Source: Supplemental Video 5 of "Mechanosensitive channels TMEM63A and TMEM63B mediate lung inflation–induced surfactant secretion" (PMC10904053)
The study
The authors ask how cells of the lung's air sacs (alveoli) sense the stretch of lung inflation and how this relates to surfactant secretion, using mouse lungs, isolated cells and knockout mice.

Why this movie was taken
It is part of a basic description of calcium signals in different alveolar cell types after mechanical ventilation. It shows an intact mouse lung, removed from the body and placed on a glass coverslip on an inverted widefield fluorescence microscope. Cx3cr1-CreERT2 drives a tdTomato-GCaMP6f fusion in myeloid cells, mostly macrophages. Only the green GCaMP6f channel is shown; GCaMP6f gets brighter when calcium rises. The label says the recording was made after ventilation and plays at 5x speed. In the matching figure, ventilation was 200 µL tidal volume for 5 min, at 1 Hz; the settings for this particular movie are not stated. Single panel; no clock or scale bar is printed, and the frame interval is not given.

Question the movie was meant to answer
What does the calcium signal in lung macrophages do after mechanical ventilation, if anything?

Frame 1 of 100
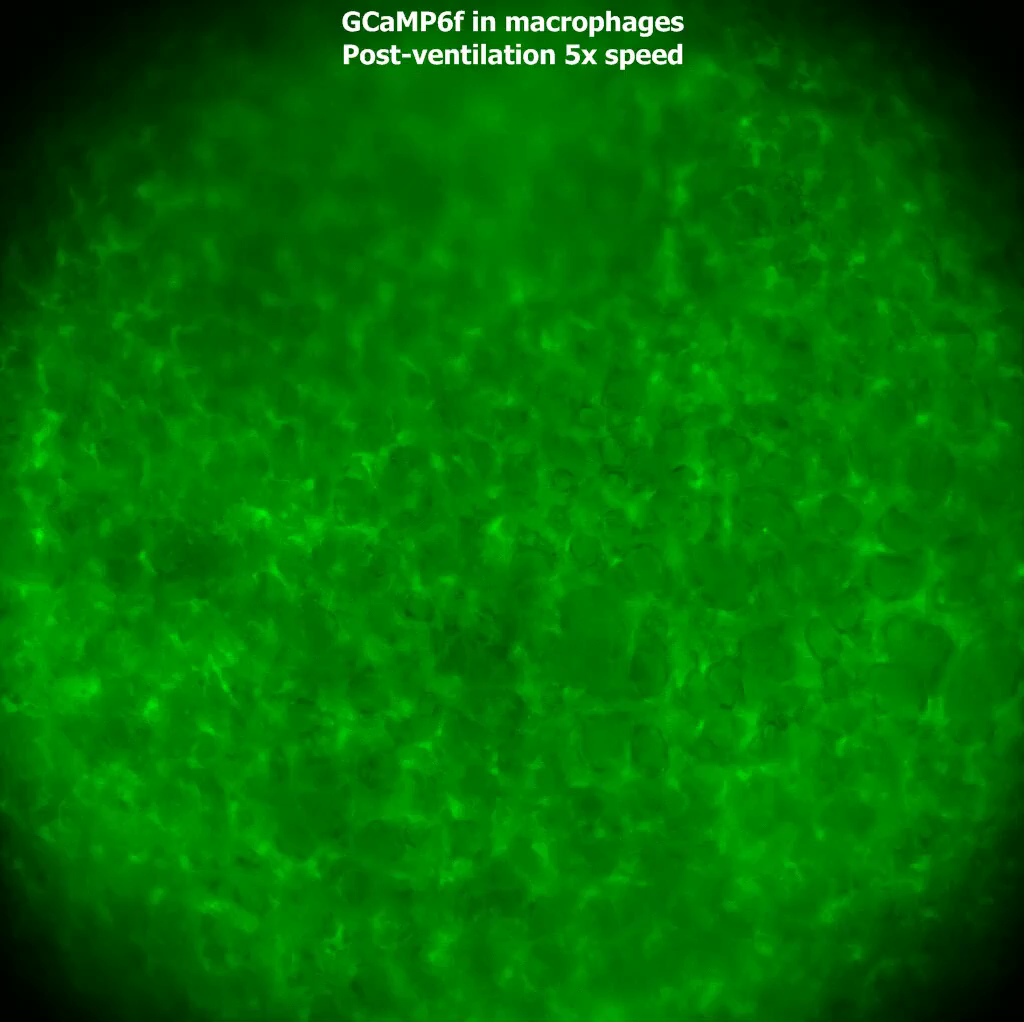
The lung's resident myeloid cells share the thin walls between air sacs with epithelium and capillaries, and the question is whether a bout of stretch leaves them signalling through calcium. Rounded, dim air spaces, clearest on one side of the field, show that the alveoli just beneath the pleura still hold air, and the labelled cells lie along and between them. Many are slender and branched, with short processes, which fits interstitial or subpleural macrophages better than the rounded macrophages that patrol the air-space surface; in adult mice, Cx3cr1 is known to favour the interstitial type, along with monocytes.

Inflation stretches the septa, and calcium could enter these cells through mechanosensitive channels such as Piezo1, or be released from stores by ATP from stretched neighbours. Either would brighten GCaMP6f, as brief flashes in single cells or waves passing between them.

At this moment, after ventilation, scattered cell bodies and processes stand modestly above a broad haze, probably out-of-focus cells plus tissue autofluorescence. Brightness here mixes calcium with reporter amount and focal depth, so one frame cannot separate resting from activated cells. No group of cells stands out as strongly lit; the test is whether individual cells change over time.

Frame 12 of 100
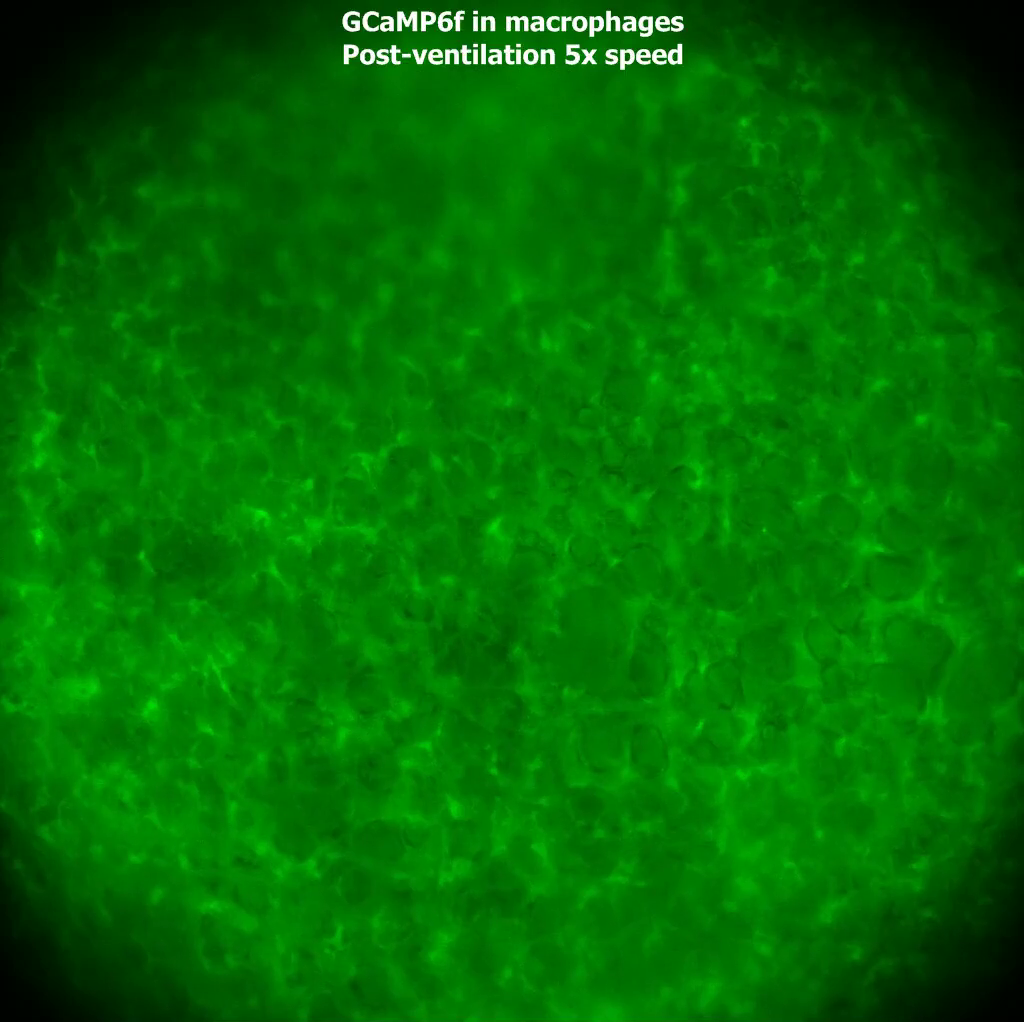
The macrophages hold their calcium steady over this stretch: the same cell bodies and branched processes stay lit at the same relative brightness. No cell flashes, and no wave passes from one cell to its neighbours. Whatever stretch did during ventilation, it has not left these cells visibly oscillating so far.

The whole field dims by about 3%, the cells by about 2%. Shared dimming is not by itself proof of bleaching, since much of the haze is probably out-of-focus macrophages and a common fall in calcium would dim both. Falling calcium should, however, dim the cells more than the autofluorescent part of the haze, and they instead hold up slightly better, so bleaching is the likelier cause.

The air spaces keep their outlines and the cells keep their arrangement, so the septa are not being visibly stretched or collapsing now, and focus shifts are unlikely to be hiding responses in the sharper areas. Two possibilities remain: calcium could be resting, or it could sit at a raised plateau, which a recording without a pre-ventilation baseline cannot rule out. Small signals in cells deep in the haze could also be missed.

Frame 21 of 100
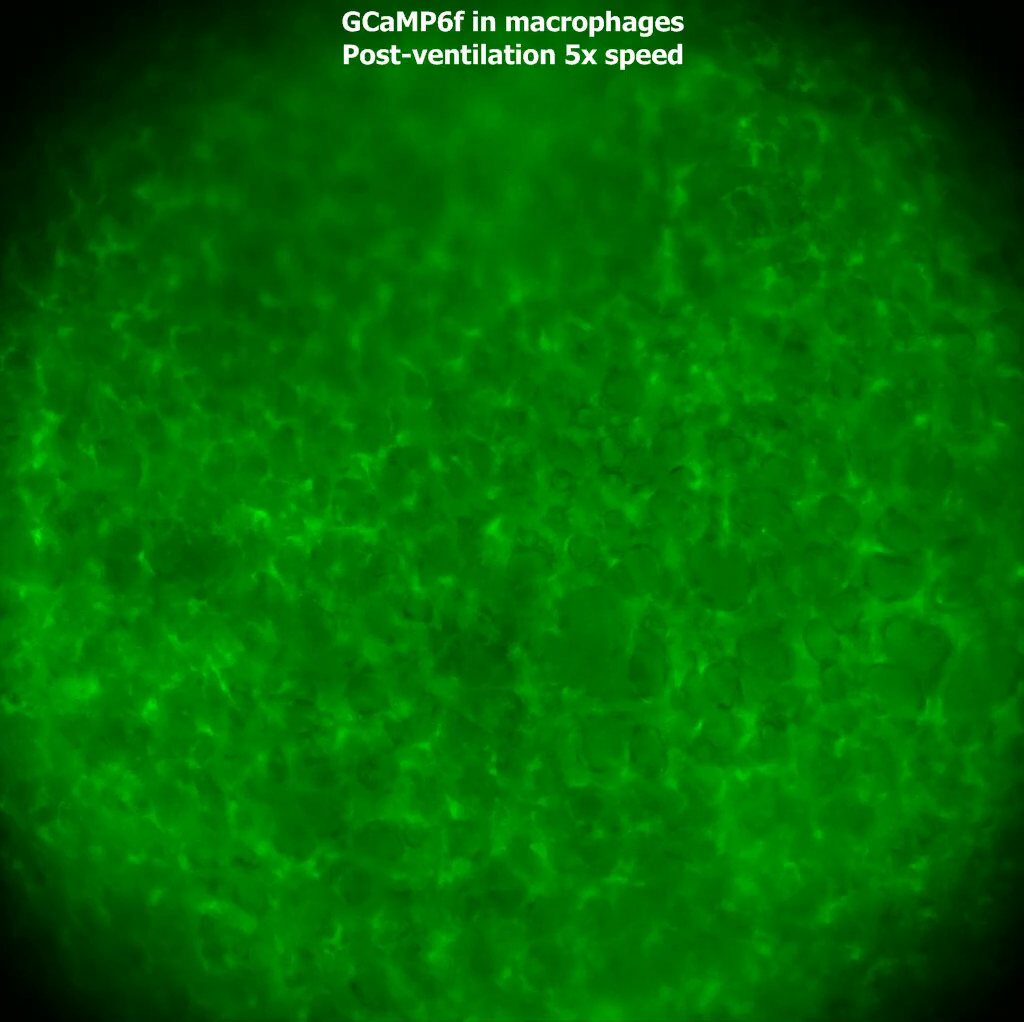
The macrophages stay quiet: the same branched cells along the septa keep the same relative GCaMP6f brightness, with no flash, no wave and no new cell lighting up. Even where the picture varies most, the small differences are shared by cells and haze alike and do not follow any cell's outline, so they are not calcium events.

The continued steadiness makes a decaying response to ventilation less likely. GCaMP6f is known to dim within about a second or so once calcium falls, so cells recovering from a transient should fade individually against their surroundings, and none visibly does. Repetitive store release, as purinergic signalling can drive in other macrophages, would make cells blink out of step, and that is also absent. Most of these cells are therefore probably near resting calcium, though a sustained plateau, or a response finished before recording began, remains possible.

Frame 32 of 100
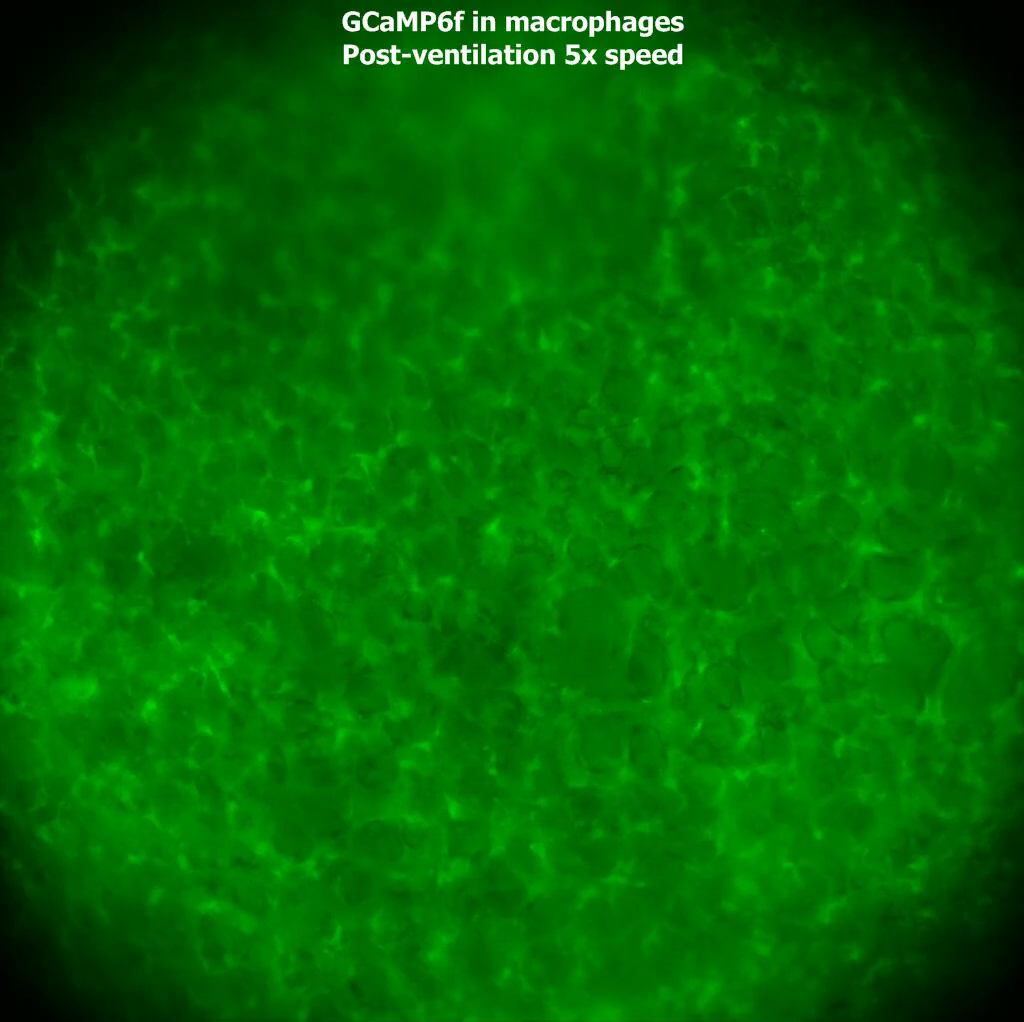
The macrophages again show no calcium response: through about a third of the recording, each branched cell along the septa keeps its GCaMP6f brightness relative to its surroundings. Processes stay as steady as cell bodies, so even local calcium signals confined to one branch are not evident, though weak ones could be lost in the haze.

Neighbouring cells do not brighten together either. If stretched epithelium were still releasing enough ATP to drive these macrophages, nearby cells should respond in clusters or in sequence. Either little such signal reaches them now, or they are not responding to it; a silent field cannot separate the two, and nothing here tests whether these cells can still respond. The silence concerns calcium only, since stretch could act on macrophages through other pathways this reporter does not see.

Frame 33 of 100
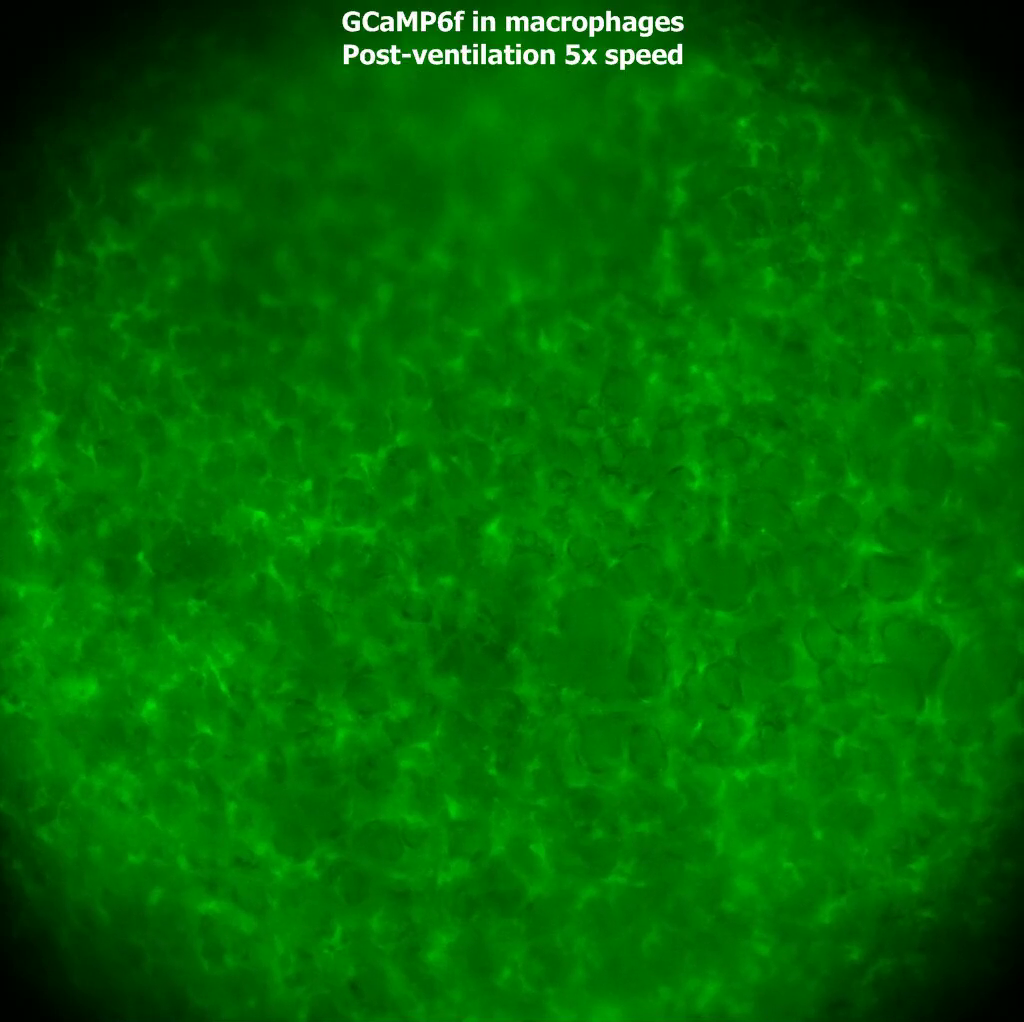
The macrophages did not visibly change their calcium over this single-frame step. The branched cells along the septa keep the same GCaMP6f brightness in bodies and processes, and the slight dimming is shared with the surrounding haze, so it does not point to calcium falling in particular cells.

Two adjacent frames add one thing: no cell is caught at the sharp onset of a transient, although GCaMP6f is known to brighten within a fraction of a second of calcium entry or store release. With this many labelled cells in view, frequent unsynchronised firing should probably catch at least one cell mid-rise or mid-fall. That fits a population near resting calcium, but so short a step cannot exclude rare events or a steady plateau.

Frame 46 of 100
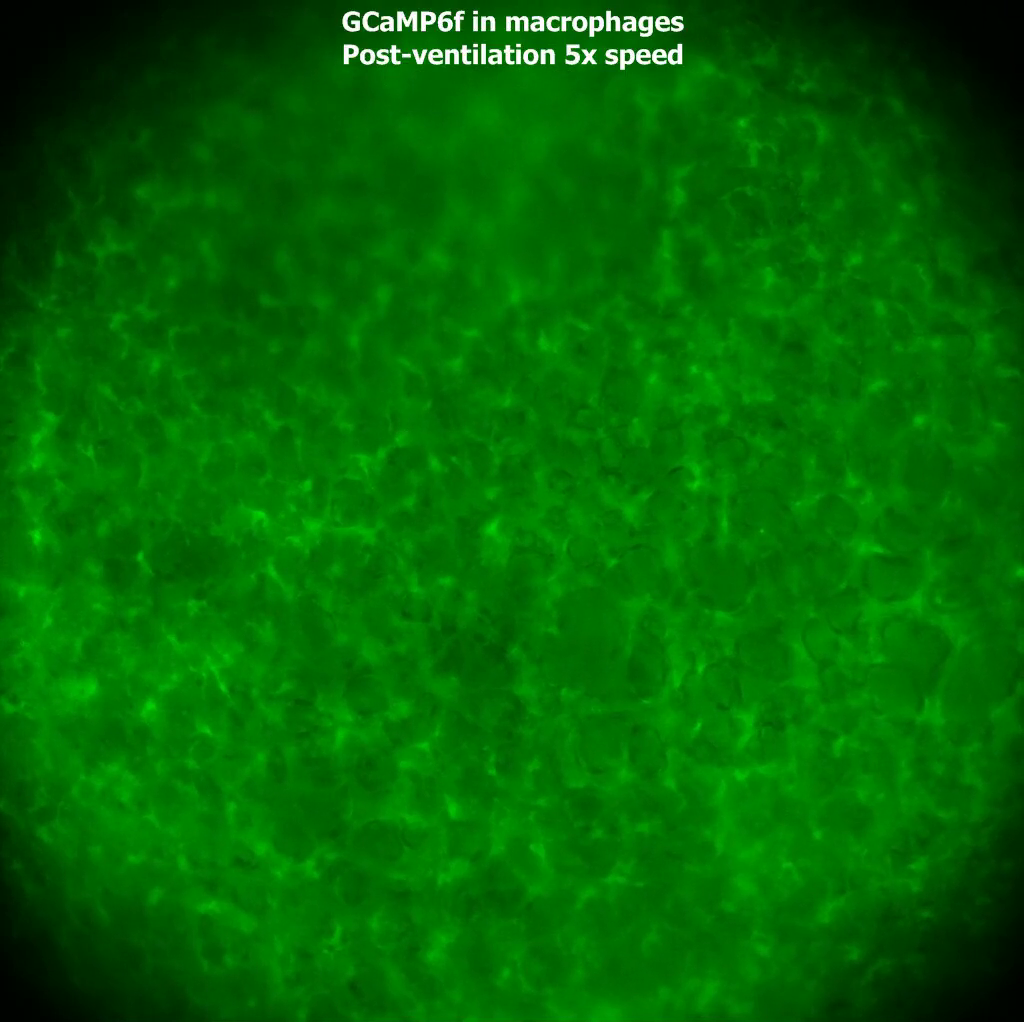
The macrophages remain calcium-silent to nearly the midpoint of the recording: the branched cells along the septa keep the same GCaMP6f brightness relative to one another, including the brighter cluster where frame-to-frame variation is greatest. No cell rises, fades or sets off a neighbour.

That constancy also bears on the raised plateau left open earlier. A plateau would need calcium entry or release to keep balancing the pumps that clear it, and across so many cells some would probably drift or drop out; none visibly does. Stable differences between cells are therefore more likely to reflect reporter amount and depth than different levels of activation, though the missing baseline still prevents proof.

The processes hold their shape and position too, so the macrophages show no visible extension or retraction over this interval, which may be too short to reveal it.

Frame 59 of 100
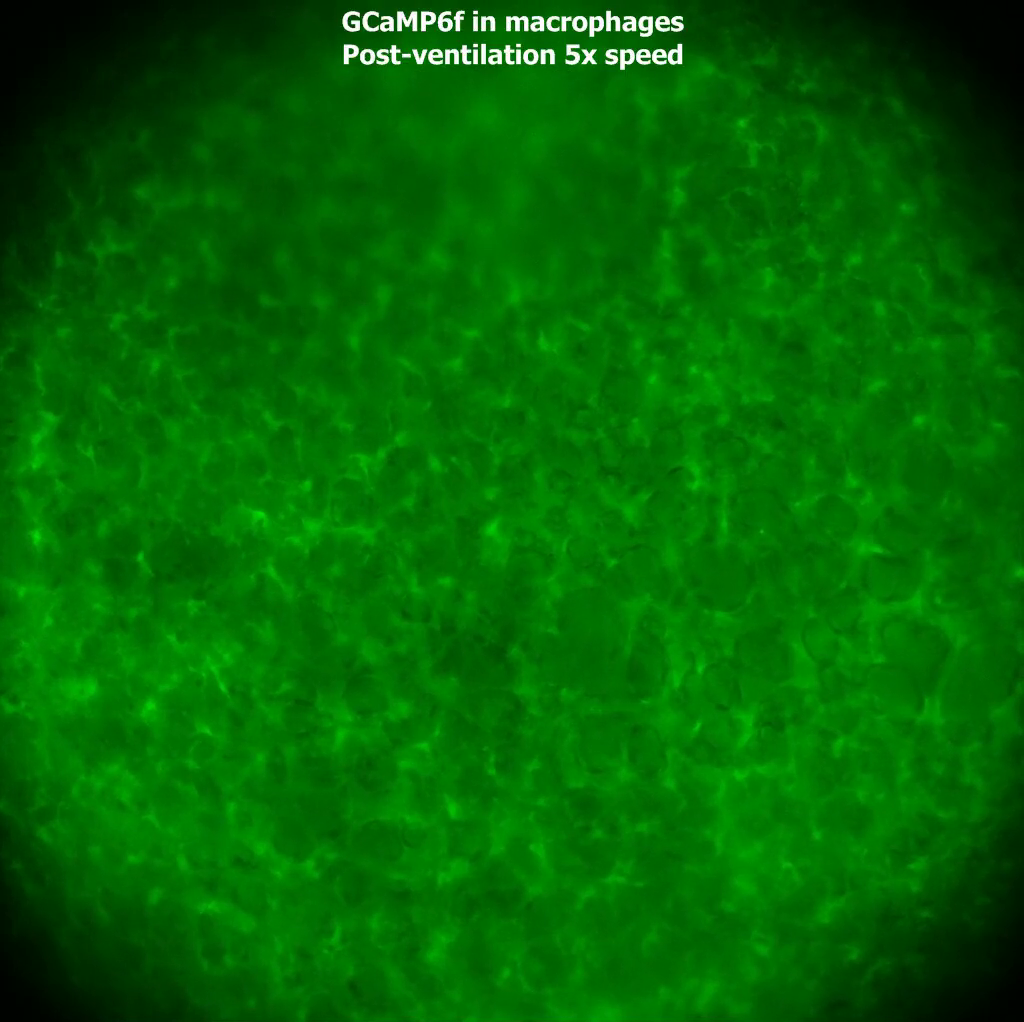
The macrophages stay calcium-silent past the midpoint: the same branched cells keep the same relative GCaMP6f brightness throughout, and the slight further dimming is shared with the haze, as bleaching would produce. No delayed response has appeared either, so a signal that builds slowly after stretch ends, for example through mediators accumulating from other cells, is not evident so far.

The silence also does not depend on local inflation. Macrophages bordering the larger, rounder air spaces are as steady as those among smaller or poorly resolved ones, although septa around the two probably carry different resting tension. If held tension alone kept mechanosensitive channels open, some regional difference might be expected; Piezo1, however, is known to inactivate quickly, so steady tension may be a weak stimulus.

GCaMP6f is dim and relatively insensitive near resting calcium, so small shifts could still pass unseen.

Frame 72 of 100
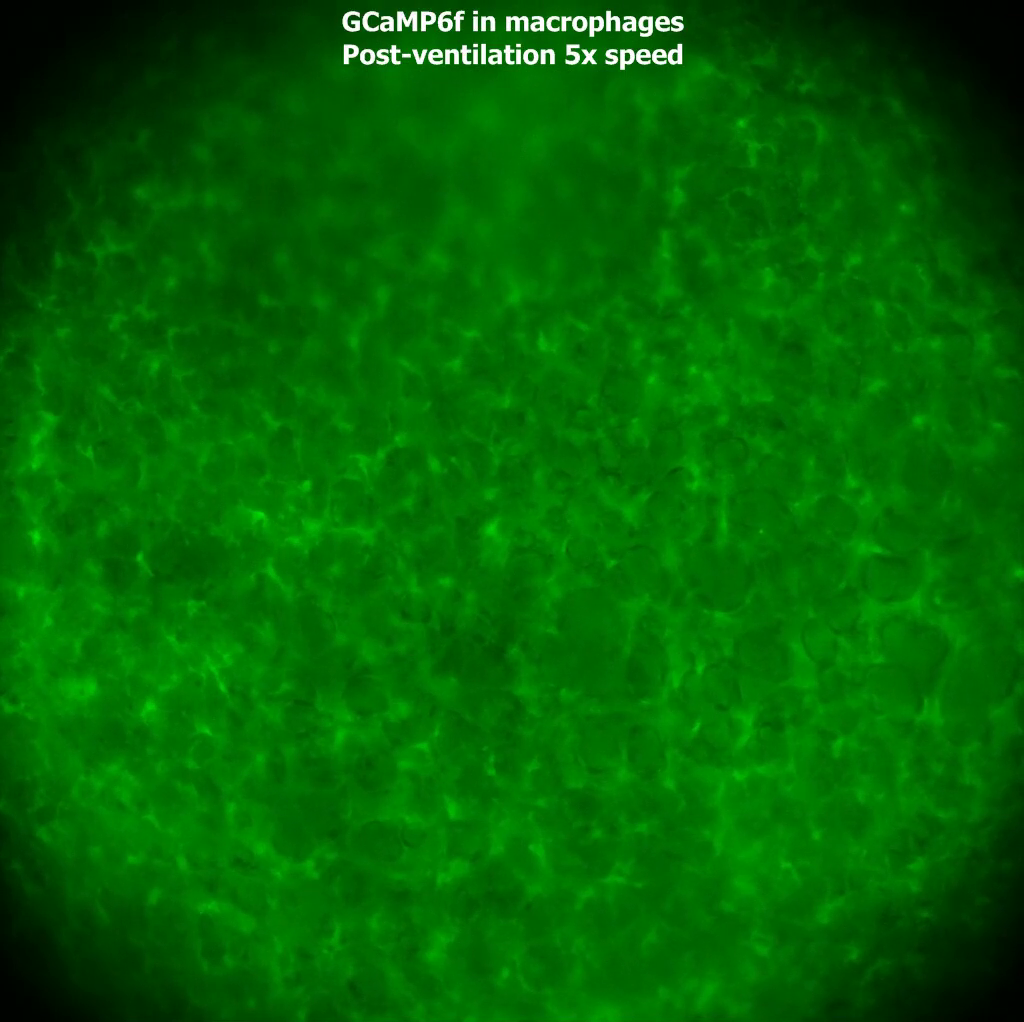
The macrophages remain calcium-silent through nearly three-quarters of the recording. Around the larger air spaces, the cells wedged at septal junctions keep the same GCaMP6f brightness relative to each other and to the haze, and none flashes or recruits a neighbour. The slight overall dimming is again shared by cells and background.

Gap junctions offer another route for calcium signals. In other work on live mouse lungs, a 15-second hyperinflation raised calcium in about a third of the sessile alveolar macrophages attached to the epithelium; the macrophages themselves were not stretched, and the rise came from internal stores and required connexin 43, while a smaller inflation gave none (PMC12890529). No such rise appears here. The branched cells may simply lack that coupling, since they are probably mostly interstitial, the stretch may have been too mild, or a rise may have ended before recording began.

The lung is also cut off from blood flow, so circulating signals that might act on these cells in life are missing.

